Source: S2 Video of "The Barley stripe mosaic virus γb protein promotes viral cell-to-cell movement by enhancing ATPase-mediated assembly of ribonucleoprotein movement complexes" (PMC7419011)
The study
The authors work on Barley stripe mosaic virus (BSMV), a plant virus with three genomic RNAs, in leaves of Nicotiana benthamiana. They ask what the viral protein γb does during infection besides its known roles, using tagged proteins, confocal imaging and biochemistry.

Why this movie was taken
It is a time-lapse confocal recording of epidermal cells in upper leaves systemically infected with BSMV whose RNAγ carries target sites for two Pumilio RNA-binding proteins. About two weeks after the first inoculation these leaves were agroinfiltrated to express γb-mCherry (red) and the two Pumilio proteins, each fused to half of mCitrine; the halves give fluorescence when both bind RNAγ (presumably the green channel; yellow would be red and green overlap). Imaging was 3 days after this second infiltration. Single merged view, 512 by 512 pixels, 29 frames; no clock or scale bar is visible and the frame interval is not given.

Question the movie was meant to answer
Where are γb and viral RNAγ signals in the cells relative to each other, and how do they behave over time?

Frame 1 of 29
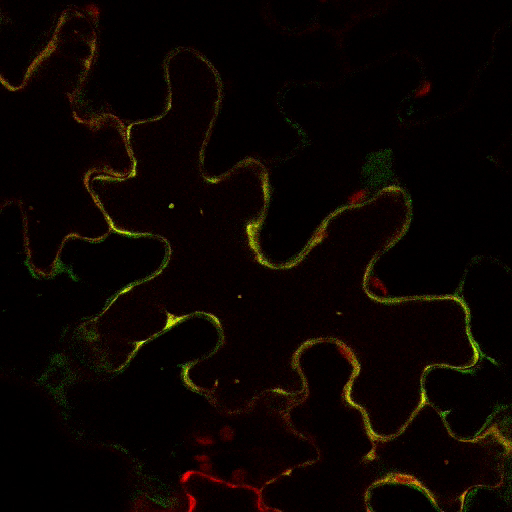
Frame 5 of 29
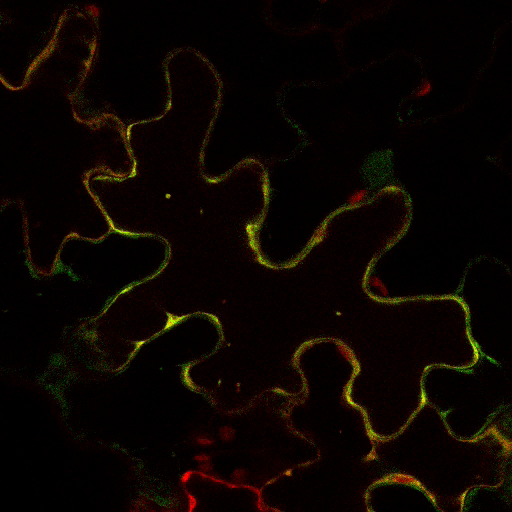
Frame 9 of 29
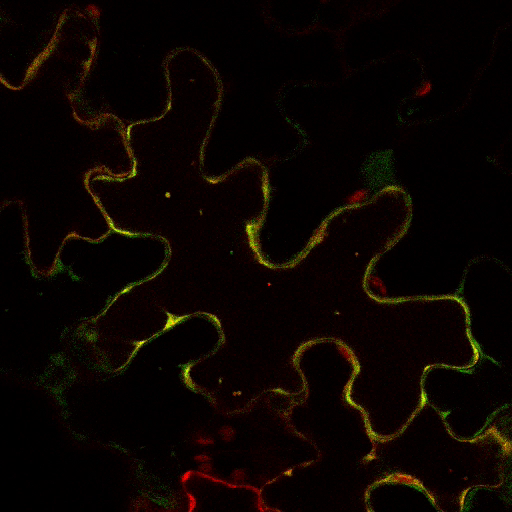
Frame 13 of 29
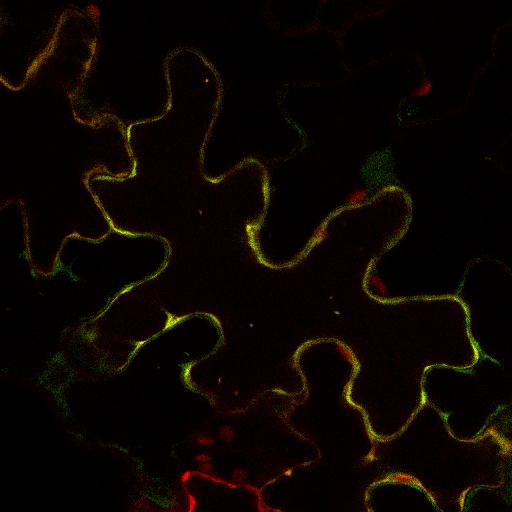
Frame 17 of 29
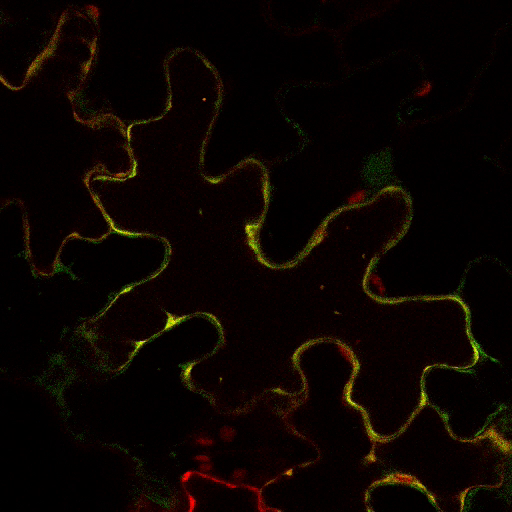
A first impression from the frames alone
Some wandering dual and mCherry-rich bodies may be inside the vacuole, as autophagic bodies would be. Seen: wandering bodies jitter, tumble and drop in and out of the section, with no strand visible, and they vary from dual-signal to mCherry-rich. Known: autophagic bodies in plant vacuoles move by Brownian motion, and acid dims mCitrine more than mCherry. Other work reports that γb interferes with autophagy through ATG7. Inference: the mobile class could be cargo delivered to the vacuole, with mCherry-rich bodies older, rather than transport granules. Against this, the largest body keeps a strong RNA reporter, no body is seen converting from dual to mCherry-only, and delivery into the vacuole is not seen.

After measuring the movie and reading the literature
Viral granules jitter loosely, perhaps inside the vacuole
In one plant cell, bright bodies carrying the viral γb protein and the viral-RNA reporter, described by the authors as granules moving in the cytoplasm, jitter and tumble like loose micron-sized particles in thin fluid, which suggests they lie in the vacuole, but no vacuole marker was used and how they got there is untested.

In this movie of a BSMV-infected leaf, small bodies carrying γb-mCherry and the RNAγ reporter wander across the interior of one central epidermal cell. The paper describes granules moving rapidly in the cytoplasm and uses them as support for transport complexes. The first reader suggested they might lie in the vacuole.

What is missing comes first. There is no tonoplast marker, z-stack, ATG8 marker or autophagy block, so location and mechanism are inferred. The one ageing test that could be run, a fall in green relative to red, was negative in 3 of 3 body groups.

The seen part holds. The field is steady and the colours coincide in moving bodies. Across 33 mobile tracks, 27 of them in the central cell, the median short-time diffusion is 0.38 µm²/s (Fig 3D calibration assumed), close to water for bodies 0.6-0.95 µm across. One two-part body tumbles through many orientations. Steps show no overall persistence, whereas γb granules in S1 do. No strand is visible near them. Cytosol should slow bodies of this size much more (established knowledge), so a vacuolar position is the simplest inference for the central cell, at about 65%.

Some results oppose it. Only four tracks have four or more positions. Apparent diffusion falls from 0.45 to 0.13 between lags 1 and 5, while simulated free diffusion stays nearly flat; matched-length tests give p of 0.04-0.10, and 0.03 for the brightest body. This modest evidence for confinement would fit tethering or a narrow compartment. Three bodies stay almost still within the lumen outline.

Autophagy is less certain still, about 35%. Bright mCitrine does not rule it out, since BSMV γa is reported to block vacuolar acidification and breakdown, but γb is reported to block ATG7-ATG8. Red-rich bodies are real at matched brightness, 7 of 24 mobile against 0 of 40 static detections, but 'redder means older' has no support. Lumen red may be haze. The reporter can form nonspecific aggregates, so green does not prove RNA.

Fig 3D and S1 Fig, the figures showing this experiment and its construct, give no vacuolar reading. Autophagic bodies in plant vacuoles are known; the nearest opened paper is a γb review, and two key primary papers could not be opened. What remains is a caution: this single movie does not show sustained directed transport of these granules. A tonoplast marker would settle location; ATG8 and concanamycin A would test autophagy.

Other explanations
1. Cytosolic bodies, the authors' location (about 25%): loosely tethered or caged in a thin unlabelled cytoplasmic layer or fine strand above or below the section. For: confinement trend and static bodies. Against: tumbling, water-like short-time mobility, no strand seen. Sustained directed transport is not seen in the four longest tracks (net/path 0.20-0.53), but a brief run cannot be excluded.
2. In the vacuole but not autophagic: shed cytoplasm, debris of a stressed cell, or precipitate (about 30%, within the vacuolar 65%). Motion cannot separate this from autophagy.
3. Aggregates of the Pumilio halves rather than viral RNA: the 2017 reporter paper saw 'large nonspecific aggregates' without the target sequence. Concerns identity, and is compatible with either location.
4. Autofluorescent particles or reflections: possible for the three static bodies (constant colour 0.477 ± 0.047); less likely for wandering ones, which vary in colour.
5. Noise, drift, channel lag, clipping alone: rejected.

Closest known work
Nearest opened: PMC12221039, a review: γb blocks ATG7-ATG8, and γa blocks V-ATPase, vacuolar acidification and cargo degradation in the same virus. It does not, in the passages read, place γb-RNAγ bodies in the vacuole. Its primary sources PMC6096602 and PMC8762549 could not be opened, so novelty is provisional.
PMC5397070 (opened): same RNA reporter; chloroplast and cytoplasmic puncta; nonspecific aggregates in the control.
PMC7139740 and PMC9584626 (opened): autophagic bodies accumulate in plant vacuoles when breakdown is blocked; not viral.
PMC5871769 (abstract only): a viral polymerase is targeted for autophagic degradation; different virus.
PMC3529358 (abstract only): mobile granules of a related movement protein.
What is left as new: only the re-reading of where the granules in this one movie may lie, with motion measurements.

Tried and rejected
Drift, splicing, bleaching, channel lag: rejected. Clipping as the whole cause of red-rich bodies: rejected at matched flux, though green fraction does rise with flux (rho 0.55). Colour conversion over time: none found. My earlier view that the fall of D with lag came from link limit and focus loss: rejected by simulation. Red lumen plateau as proof of vacuolar mCherry: not accepted. First lumen mask covered most of the frame; not used. Automatic strand test: contaminated and its green control failed; only visual inspection is used. First S1 run gave no output, redone. S1 interval and scale not established, so only direction compared.

